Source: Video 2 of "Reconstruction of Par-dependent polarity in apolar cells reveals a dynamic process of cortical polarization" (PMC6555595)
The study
The Par complex (Par3, Par6 and aPKC) is a conserved system for cell polarity. S2 cells express all three proteins but are normally non-polar, round cells about 10 µm across that do not adhere to each other. The authors raise the amount of single components and image the cells live and at super-resolution.

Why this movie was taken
To follow Par6 over time while Par3 is being switched on. Cells were transfected with Par6-GFP and aPKC (both under the constitutive actin promoter) and with myc-Par3-mKate2 under the copper-inducible Metallothionein promoter. Two days later CuSO4 was added (time 0). The single greyscale panel shows Par6-GFP only; Par3-mKate2 is not displayed. It is a 3D time-lapse from a spinning-disk confocal (z-step 1 µm); how the planes were combined for display is not stated. Parts of neighbouring cells are also in view. The printed clock, read as h:min after CuSO4, runs from 01:30 to 04:51, apparently about one frame per minute. No scale bar is visible.

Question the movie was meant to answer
Does the distribution of Par6-GFP in the cell change after Par3 induction, and if so when, where and in what form?

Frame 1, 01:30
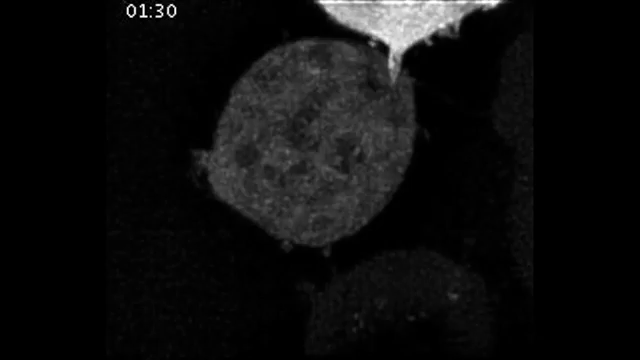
At 90 minutes after copper, Par6 in the central cell is still spread through the cytoplasm, the state expected of a non-polar S2 cell. Par6-GFP forms a fine, uneven haze that reaches the cell edge without a convincing cortical rim, patch or cap. The darker rounded areas within it are probably vacuoles or other organelles that exclude the protein.

In other work, Par6 binds aPKC through their PB1 domains, and the pair has little lasting hold on the membrane alone. Par3 can supply that hold: it self-associates through its N-terminal domain, binds membrane phospholipids, and docks Par6 and aPKC. Here Par6 and aPKC are made continuously while copper switches on extra Par3, so the experiment asks whether rising Par3 can pull the existing Par6 pool out of the cytosol and concentrate it at the cortex. Par3 is not displayed, so its level at this moment is unknown.

The cell is rounded, with a few small surface protrusions. A neighbour with far stronger Par6-GFP extends a tapered process onto or over its edge; that signal belongs to the neighbour and should not be read as a Par6 domain. The other neighbours are much dimmer, as expected from variable transient transfection.

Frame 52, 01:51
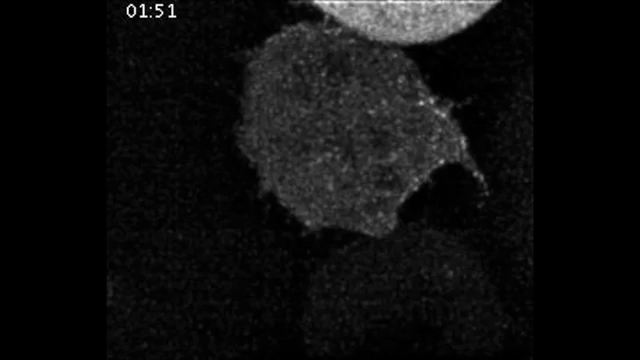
Par6 is starting to leave its uniform distribution and gather in small clusters at the cortex, on one side of the cell. A few faint puncta appear at the base of a protrusion by about 01:37. They are brighter and more numerous by 01:47, and by 01:51 they form a broken, beaded line along the flank and the concave edge beside the extended process. Most Par6 still lies in the cytoplasm, so this is early recruitment.

The likely cause is newly made Par3 oligomerising on the membrane and docking Par6–aPKC, although Par3 is not displayed. Membrane folding at the protrusion could brighten that edge too, but discrete dots along the smoother concave edge favour real clusters.

The cell also goes from round to angular as protrusions grow and remodel, probably through actin; whether this guides the clusters or merely accompanies them is unclear. The bright neighbour withdrew its process by 01:33, before the puncta appeared, and they lie away from its main contact, so they are not its leftover signal.

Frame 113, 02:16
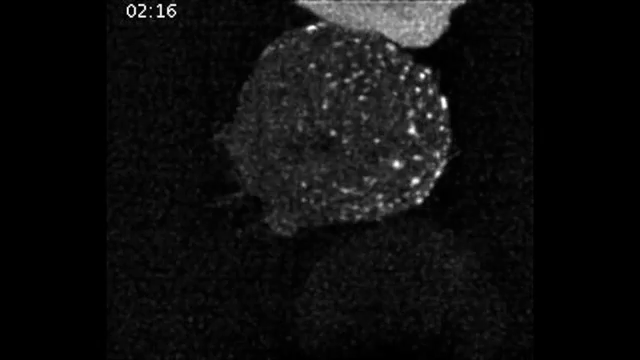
Par6 is now moving from cytosol to cortex in earnest, as separate clusters that make the cell visibly asymmetric. Until about 02:03 the puncta multiply only slowly. By 02:08 they are clearly brighter, and by 02:16 dozens of them cover roughly the half of the cell where they first appeared, while the opposite side keeps mostly diffuse Par6. The haze between clusters looks dimmer, consistent with depletion of the soluble pool, though bleaching may contribute.

The protrusion on the clustered side retracts between 02:03 and 02:08 and that flank rounds up, yet the clusters persist and brighten. Membrane folding therefore cannot explain them. Spots seen over the cell's face are probably on its upper or lower cortex, but internal ones cannot be excluded.

Rising Par3 that oligomerises and docks Par6–aPKC would fit this acceleration. Larger clusters could grow by recruitment or by merging; individual spots cannot be followed well enough to tell.

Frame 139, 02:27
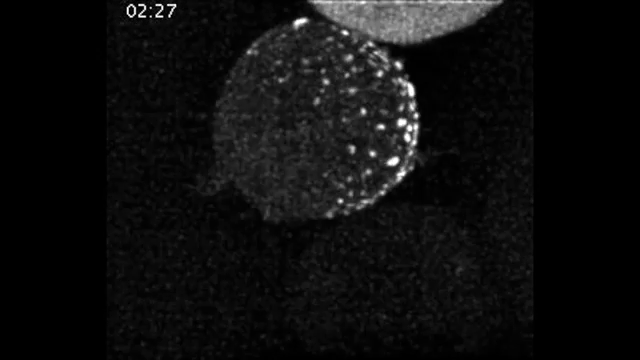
Par6 is consolidating from many fine dots into fewer, larger and brighter cortical clusters, which makes the cell's asymmetry sharper. By about 02:21-02:23, clusters crowd along the margin of the Par6-rich side. By 02:27 they form a dense, nearly continuous beaded arc there, while large spots over the cell's face stand apart with little signal between them. The opposite side still holds mainly diffuse Par6.

Coarsening of this kind probably combines continued recruitment by Par3 with fusion of neighbouring clusters, or growth of large ones as small ones lose material. Drift of clusters toward the margin is also possible, but the cell shifts and may be rotating, which would turn more of the clustered cortex edge-on.

The cell meanwhile becomes almost spherical as its angular outline smooths, though a few thin protrusions remain. Par6 asymmetry therefore does not need an elongated or angular shape. The densest clusters lie beside, rather than within, the contact with the bright neighbour, so that contact does not simply mark the domain.

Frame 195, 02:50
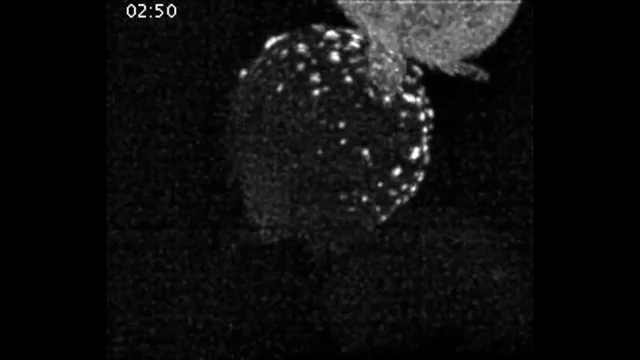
Par6 keeps draining from the cytosol while its clusters stop changing much in number, and the cell holds the same Par6-rich side. Since 02:27 the diffuse haze has fallen by about a third relative to the bright neighbour's diffuse signal, so bleaching alone does not explain it and the soluble pool is probably shrinking into the clusters. Below the neighbour, about 50 clusters remain, and their typical brightness levels off after about 02:33, so the rapid coarsening has slowed. Clusters along the upper margin still brighten and lengthen between 02:34 and 02:42. By 02:50 the dense marginal arc has opened into separate beads, and the spots over the face stand well apart.

One large cluster near the margin can be followed throughout and barely changes position relative to its neighbours. The domain therefore seems to be held in place, with little whole-cell rotation in this interval. Par3 assemblies tied to the membrane would explain this; individual fusions are not resolved.

The bright neighbour pushes a new process over the clustered cortex by 02:50. It arrives long after the asymmetry formed, so it cannot have caused it, but it may hide some clusters. The cell's lower outline also becomes angular again without scattering the domain.

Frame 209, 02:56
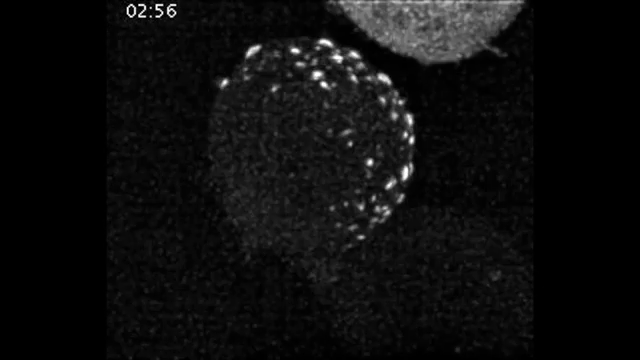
Par6 keeps its one-sided clustered domain as the neighbour lets go, so continued contact is not needed to maintain the asymmetry. The neighbour's process shortens from 02:51 and is gone by 02:55, leaving a clear gap, as expected of weakly adhesive S2 cells. The cortex it had covered carries clusters that join those on either side, confirming that the process was hiding part of one continuous domain. Whether earlier contact helped position the domain remains open.

The cell also shifts away from the neighbour, rounds its upper flank and extends a faint protrusion from the Par6-poor end. Relative to the outline, several clusters over the face now lie nearer the Par6-rich margin, leaving the centre emptier. A slight roll of the cell could explain this, as could cortical flow or contraction of the domain; one view cannot separate them. The large paired clusters on that margin stay recognisable, consistent with stable Par3-based assemblies. Over these six minutes there is no clear further recruitment.

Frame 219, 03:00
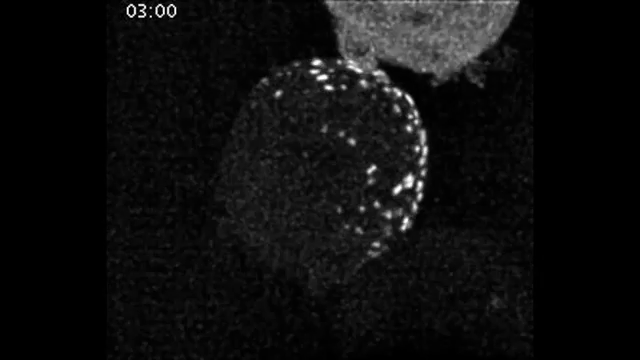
The cell keeps its Par6-rich side, but probably rolls slightly, bringing a different part of the clustered cortex edge-on. The large paired clusters that sat on the margin now lie inside it, moving together with the spots over the face. A fresh row of closely spaced clusters forms the edge beyond them, sharpest from 02:59. On the opposite shoulder, two large marginal clusters fade after 02:58, as expected if they turn out of the imaged planes, although disassembly is possible.

Because this shift runs opposite to the previous one, rolling becomes a better explanation for both than steady contraction of the domain. The new marginal row therefore need not mean new recruitment. The paired clusters draw together and now appear to touch, which may be early fusion or a change in viewing angle.

The bright neighbour ruffles, then pushes a blunt process onto the clustered shoulder by 03:00. The domain persisted through the contact-free minutes, consistent with Par3-based assemblies sustaining themselves.

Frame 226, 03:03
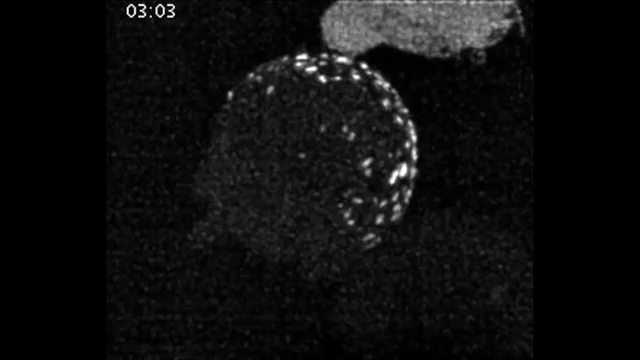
The Par6 domain holds as a stable cap while the rest of the cell changes shape, so its clusters behave as lasting assemblies tied to the cortex. The Par6-rich side stays smoothly curved, with its beaded edge intact. The Par6-poor end loosens into a broad, faint outline and extends a weak protrusion, clearest from 03:02, probably through actin remodelling; clusters do not follow it.

The paired clusters separate at 03:01, touch again at 03:02 and lie side by side as two elongated bodies at 03:03. The contact I suggested might be early fusion was therefore not a completed merger. Near the lower flank, spots brighten and briefly join into a curved chain before resolving into a loose ring, which could be small rearrangements or cortex coming into focus.

By 03:03 a distinct cluster marks the far shoulder where others had faded, fitting slight rolling better than disassembly, although new recruitment is possible. The neighbour draws back to a narrow contact without altering the clusters beneath.

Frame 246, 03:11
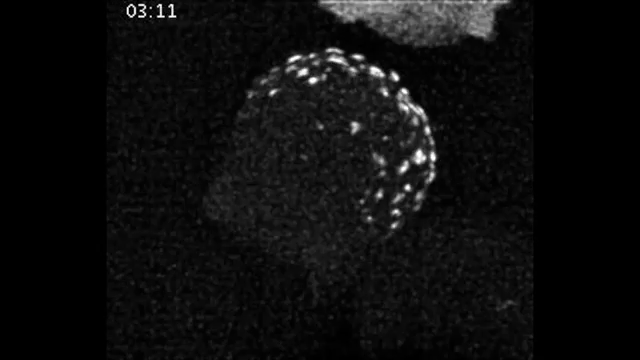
The Par6-rich cortex now deforms, and its clusters travel with it, which supports their being anchored to the cell surface. The shoulder is smooth at 03:04, flattens slightly by 03:08 and is notched by 03:10, with the flank below bulging outward. Clusters line both sides of the notch and the bulge as a tight row, and the domain does not disperse. Local actomyosin contraction, or a weak bulge of the membrane and cortex, could cause this. Folding may also make the row look denser, so it need not mean new recruitment.

The neighbour has separated by 03:05, so it is not pushing in the notch, and the asymmetry again outlasts contact. The Par6-poor end extends and then blunts its corners without gaining clusters.

The paired clusters remain two bodies, again lying inside the margin by 03:11, probably through slight rolling. Two spots over the face give way to one compact, brighter spot by 03:10. This may be fusion, although their brightness fluctuates with focus in between.

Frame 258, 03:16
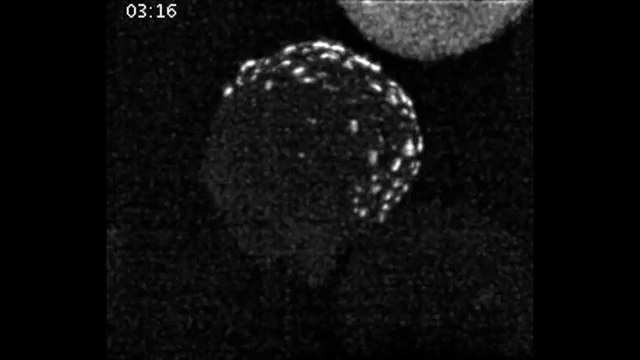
The Par6 domain keeps its pattern while the cortex beneath it relaxes and the cell rounds, so its clusters are tied to the surface more firmly than to any particular cell shape. The notch smooths by 03:13, and a shallower indentation at 03:14 also eases. That reversibility fits local actomyosin contraction and relaxation, though a roll or a weak bulge remains possible. The clusters on both sides survive it.

The far shoulder fills out from 03:13, and its faint spots become bright marginal clusters ending abruptly at one distinct spot. Unfolding or slight rolling could bring them edge-on, but added recruitment cannot be excluded. Beyond that limit the cortex stays bare, even as the Par6-poor end loses its corner and pushes out a broad protrusion.

The paired clusters reach the margin around 03:13–03:14, then sit slightly inside again, still separate. The compact spot over the face has not split again, modestly supporting fusion. Neighbouring clusters on the upper margin now look like short bars, through partial merging or overlap. The neighbour rounds up without clear contact.

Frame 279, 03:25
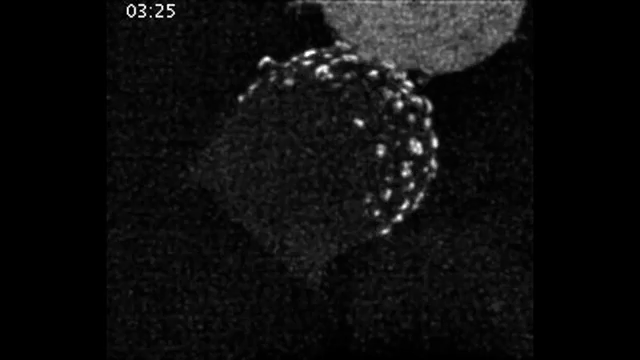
The Par6 domain stays confined to the same side while the two parts of the cell surface behave differently, again pointing to clusters anchored to one stretch of cortex. The Par6-poor end rounds off by about 03:20–03:22, then draws out into two faint corners by 03:25, probably through actin remodelling. Clusters enter neither corner, and the domain still stops abruptly at both of its limits.

The neighbour reaches the clustered shoulder with a blunt process by 03:17–03:18, then replaces it with a broader contact. The shoulder flattens and kinks beside that contact by 03:23–03:25, so pushing or local cortical contraction could be responsible. Clusters remain visible along and within the overlap, neither dispersing nor obviously gathering there.

On the flank, clusters stand farther inside the margin and farther apart, probably through slight rolling or cortical stretch. The compact spot over the face persists unsplit, while two fainter spots nearby are lost by 03:25. That could be continued coarsening, but a focus change is equally possible.

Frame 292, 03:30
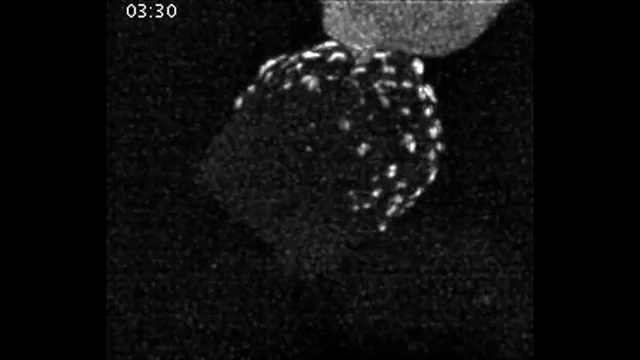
The dented shoulder pushes back out as the neighbour recedes, and the Par6 clusters ride with the cortex. The kink fills from 03:26, in the same minutes that the neighbour's edge begins a steady retreat, which continues to 03:30. The two cannot be separated in time, so release from pushing, relaxation of local contraction or a weak bulge could each restore the shoulder. By 03:30 a bright cluster marks the new corner, and the neighbour touches through only a narrow process. The clusters near the former overlap stand clear of one another, many as short bars, which could be partial merging, stretch or oblique viewing.

Spots over the face shift away from the Par6-rich margin, those nearest the centre moving most. That gradient fits slight rolling, although spreading of the cortex could contribute. The compact spot grows dimmer and broader, probably through focus, and the paired clusters stay recognisable.

The Par6-poor end blunts its lower corner without acquiring a clustered rim, and both domain limits barely move. There is no clear sign of further recruitment.

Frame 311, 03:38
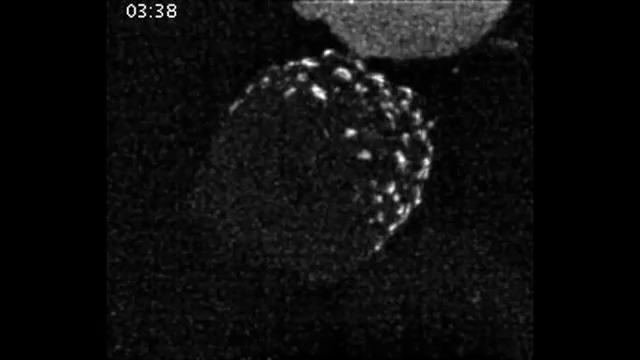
The Par6 domain keeps its place while individual clusters change form, so the cap is stable as a whole but its assemblies can still be remodelled. Beneath the far shoulder, an irregular, lobed cluster becomes a compact bar by 03:38. The paired clusters on the flank look like one elongated body at 03:33–03:35, show separate lobes at 03:36, and look single again at 03:37–03:38. Such switching within a minute fits a changing view of two close Par3-based assemblies better than completed fusion.

Under the once-dented shoulder, Par6 forms an open, bent strand that persists from 03:30 to 03:37, then looks more like separate spots. Clusters therefore need not be simple round droplets, although closely spaced dots could blur into a strand. The compact spot brightens, blurs again at 03:35–03:36 and is sharp by 03:37, supporting a focus effect for its earlier dimming.

The neighbour withdraws its narrow process by about 03:34, and the shoulder's corner smooths by 03:38 with clusters still along it. The Par6-poor end remodels without gaining clusters; neither domain limit clearly advances.

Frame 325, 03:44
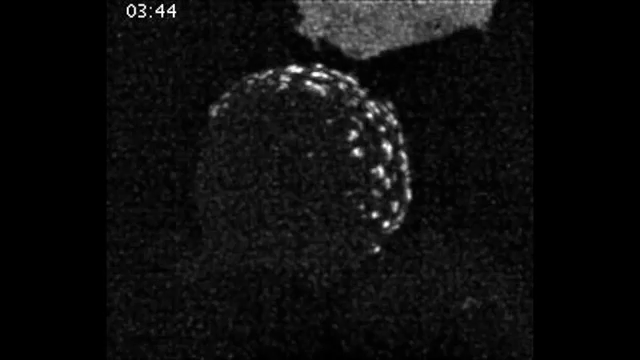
The Par6-rich cap now appears narrower, probably because the cell rolls and turns it edge-on. From about 03:40, both the upper margin and the flank come closer to the clusters over the face. The spots nearest the centre draw together, and the upper clusters become bars stacked parallel to the edge. Foreshortening on a tilted surface would do this. Cortical contraction gathering the domain could contribute, and the cell also shifts toward its Par6-poor side, whose cortex stays bare.

Under the shoulder, Par6 again forms a bent strand and briefly a faint loop at 03:43, then separate clusters along a smoother edge by 03:44. Ruffling of the cortex with clusters attached is a likely cause. The elongated flank body regains a two-lobed form, so the fusion I considered remains unproven.

At the lower limit, one cluster is left separated from the rest as the flank rounds inward, through local stretch or changed focus. The neighbour's tip comes close at 03:40–03:41 and then pulls clear, and the asymmetry persists.

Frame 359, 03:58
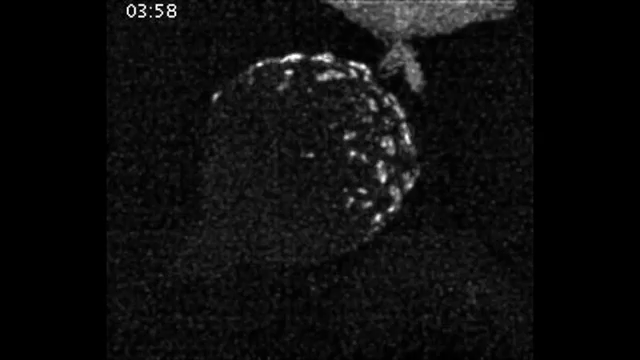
Par6 clusters on the stable cap are changing from compact beads into longer bars and bent strands, so the assemblies are remodelling while the domain holds its side. Along the upper margin, separate beads give way to longer arcs by 03:51–03:55. On the flank, neighbouring clusters elongate and seem to link into a branched strand, clearest at 03:51–03:53. By 03:58 that strand has become lobed bodies, one of them apparently with a dimmer centre. Par3-based assemblies joining end to end and rearranging would fit this. Edge-on viewing could stretch those near the margin, but explains the branched and open shapes inside it less well.

The flank bulges into a blunt corner, and a step at the shoulder at 03:55 largely smooths by 03:58; clusters follow both, as expected if they are anchored to the cortex. The spots over the face spread out again, so the earlier narrowing was reversible, consistent with rolling. The Par6-poor side stays bare. The neighbour reaches out from 03:48 to about 03:52 without touching the clustered cortex, then sends another process beside the shoulder from about 03:57, forked by 03:58. Contact is therefore not needed for the remodelling.

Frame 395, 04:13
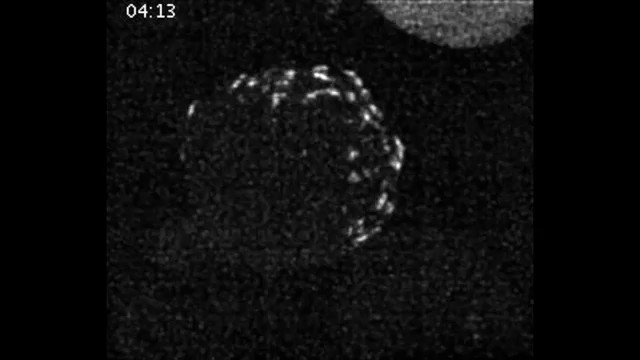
The Par6 cap keeps its side while its clusters go on remodelling as elongated, open assemblies. The thick bar beneath the upper margin becomes a slender arc by 04:05 and keeps that form through 04:13, so it is a lasting structure and not a chance overlap of dots. Above it, a marginal bar shows a dimmer centre at 04:10 and then looks like two parallel strands at 04:13. Rearranging Par3-based networks could open this way, though a tilting cortex could also separate stacked clusters.

Along the flank, the nearly continuous line of 04:03 breaks into bars with clear gaps as the cortex bends into a corner from 04:08. Stretch, coarsening or rolling could each contribute. Two spots over the face persist, still separate.

From about 04:02, faint dots trail past the far limit on and off, strongest at 04:10 and largely gone a minute later. Such quick coming and going suggests cortex slipping in and out of view more than steady spreading. The neighbour's blunt process, against the shoulder at 04:00, withdraws by 04:05 and that cell rounds up, without dispersing the cap.

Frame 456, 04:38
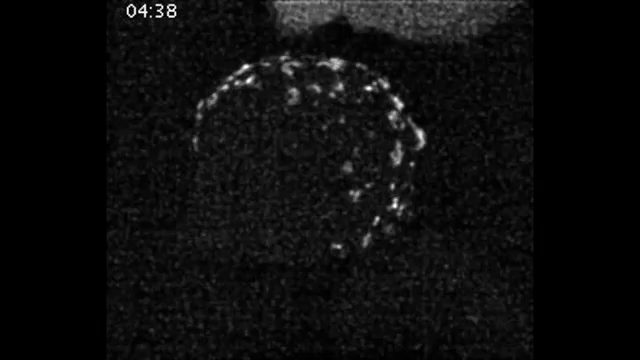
The Par6 domain first seems to shorten and then occupies a longer stretch of cortex, while the opposite side stays bare. From 04:15 to about 04:19 the far-limit cluster drops out of view and many other clusters dim, then both recover from 04:21. So broad a dip and return fits a tilt or focus change, which makes the length of the domain hard to judge in one view. Beads then fill the far shoulder by 04:25, and by 04:29–04:38 they form a nearly continuous chain ending abruptly about 35° farther around the cell than the limit held before. Other clusters keep their places around the margin, so the cell has not simply turned in the plane. Tilt probably contributes, but added Par3-based recruitment or spreading remains possible. The neighbour extends processes nearby without clear contact.

Some assemblies keep an open form: one beneath the upper margin shows a dimmer centre at 04:25, most clearly around 04:28–04:31, and again at 04:38. On the flank, two parallel bars appear by 04:29, and the outer one bows outward by 04:38, probably carried by a small cortical bulge. The spots over the face persist.

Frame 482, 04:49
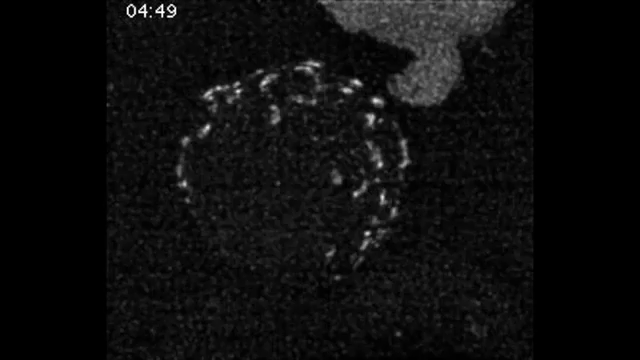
The cap's cortex is bulging in two places, and the Par6 clusters follow it outward, further evidence that they are anchored to the surface. On the flank, the outer bar arcs away from the inner one by 04:41, then becomes a longer, thinner, beaded line as the bulge broadens, while the inner bar barely moves. Stretching of a Par3-based assembly would fit, though tilt could contribute. The far shoulder's chain separates into two strands by 04:41. One edges a small protrusion from 04:43 that sharpens into a corner by 04:49, leaving gaps between clusters, probably through a weak bulge or local actomyosin remodelling.

Both domain limits now lie farther around the cell, but the cortex between them stays nearly bare. Rolling or stretch could explain this without new recruitment. Under the upper margin, the assembly with the dimmer centre opens into a hooked bar by 04:41, and later clusters outline an open loop; the face spots remain separate.

The neighbour sends a blunt process close to the near shoulder only from 04:48, too late to have caused these bulges.

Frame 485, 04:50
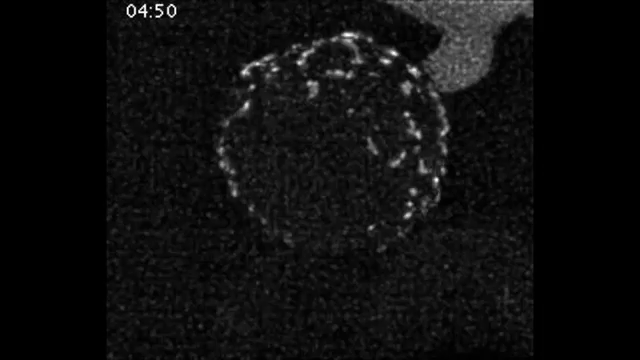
The Par6 cap keeps its cluster pattern, but clusters now show along much more of the margin. A focus or tilt change probably explains this better than a burst of recruitment. In one minute both cells jump the same way, so most of the movement is a shift of the field rather than migration. Meanwhile the flank's broken outer line becomes nearly continuous, and a face spot turns into a short bar. Such widespread change fits a different slice of cortex coming into view.

Beyond the far limit, a bright cluster and a trail of fainter dots now run toward the lower limit, which has barely moved relative to the cell. The bare cortex is therefore shorter than I described, and Par6 may reach farther around the cell than earlier views showed. Real spreading cannot be excluded.

The open loop under the upper margin keeps its arrangement and looks clearer, supporting a lasting Par3-based assembly. The neighbour's process now meets the shoulder, with clusters still lining it.

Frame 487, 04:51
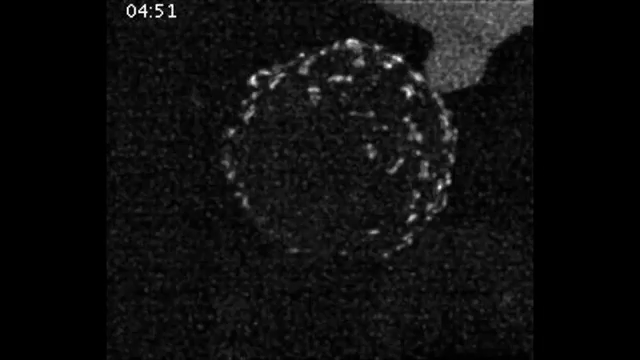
By the last frame, Par6 has settled into separate cortical clusters with almost no cytosolic haze left, and most still lie on the side where they first appeared. Scattered weak spots cross the opposite cortex, so that side is Par6-poor but not strictly bare. Since the start, the haze has fallen about fourfold relative to the neighbour's diffuse signal, which has itself dropped to about 40%. Bleaching therefore accounts for part of the fading, and transfer into clusters, probably through Par3, for much of the rest.

The open loop loses its continuity within a minute: its right limb gives way to a separate blob and its left limb shortens, while the bar below persists. Breakage is possible, but the outline shifts sideways more than the face spots do, so slight rolling or a focus change is likelier. The same applies to the face bar that becomes lobed and the thin new bar above it.

The neighbour still touches the clustered shoulder, yet its own abundant Par6 stays diffuse. High Par6 alone is therefore not enough for clustering; that cell probably makes little Par3.

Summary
Par6 moves from the cytosol into clusters anchored on one side of the cortex. Par3 probably drives this by self-associating on the membrane and docking Par6–aPKC, as known from other work; Par3 is not shown here. At 01:30 Par6-GFP is diffuse in the central cell. Faint cortical puncta appear by about 01:37 and form a beaded line by 01:51. Recruitment accelerates after 02:03, so that dozens of clusters cover about half the cell by 02:16. Between about 02:10 and 02:30 the typical cluster roughly triples in brightness while the number falls only modestly; both then change little while the haze keeps fading. The bright neighbour's diffuse signal falls to about 40% over the movie, but the central cell's haze falls about fourfold further, so bleaching explains only part of the loss. The cap outlasts protrusion, rounding, denting (03:10) and repeated neighbour contact. From about 03:51 many beads become bars, strands and open loops. After a brief dip in view (04:15–04:20), clusters line more of the margin, through spreading, rolling or focus, leaving one Par6-poor stretch at 04:51.

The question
Yes: Par6-GFP changes from diffuse cytoplasmic (01:30) to discrete cortical clusters, first visible at about 01:37–01:51, obvious by 02:16 and strongly one-sided by 02:56. The clusters begin as dots and later include bars and open strands (03:58, 04:51). The movie answers when, where and in what form clearly for this one cell, but whether the domain truly spreads at the end only partly, because clusters may rotate or focus into view. It does not by itself show that Par3 is the cause: Par3-mKate2 is not displayed, and no uninduced cell is followed. The neighbour's diffuse Par6 fits a need for Par3, but its Par3 level is unknown.

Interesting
1. Clusters ride bulges and dents of the cortex without dispersing (03:04–03:16, 04:38–04:49). They are probably anchored to membrane or cortical actin; I am fairly confident of attachment, not of the partner. In the same study's latrunculin B movie of another cell, the surface breaks into bulges and stalks that still carry compact Par6 bodies for tens of minutes, so clusters can probably hold together on membrane without intact actin. Imaging membrane and actin markers with Par6 before and after the drug would show what F-actin adds.

2. Beads give way to bars, branched strands and open loops (03:51 onward), suggesting network-like assemblies rather than simple round droplets. My confidence is moderate, since blur and tilt can mimic these shapes. A lasting outline need not mean fixed molecules: in COS7 cells, puncta of truncated Par3 with Par6 fuse and exchange with a half-time of about 10 s, and protein condensates on lipid bilayers can grow into irregular meshes (PMC7211019). Super-resolution imaging, photobleaching of single clusters and Par3 oligomerisation mutants would help.

3. Asymmetry starts on one flank, away from the main neighbour contact, near a protrusion that later retracts. Positive feedback on small initial differences, or a local cortical cue, could choose the side. My confidence in either is low from one cell. Mapping the first puncta against protrusions and contacts in many cells, including isolated ones, would separate these.

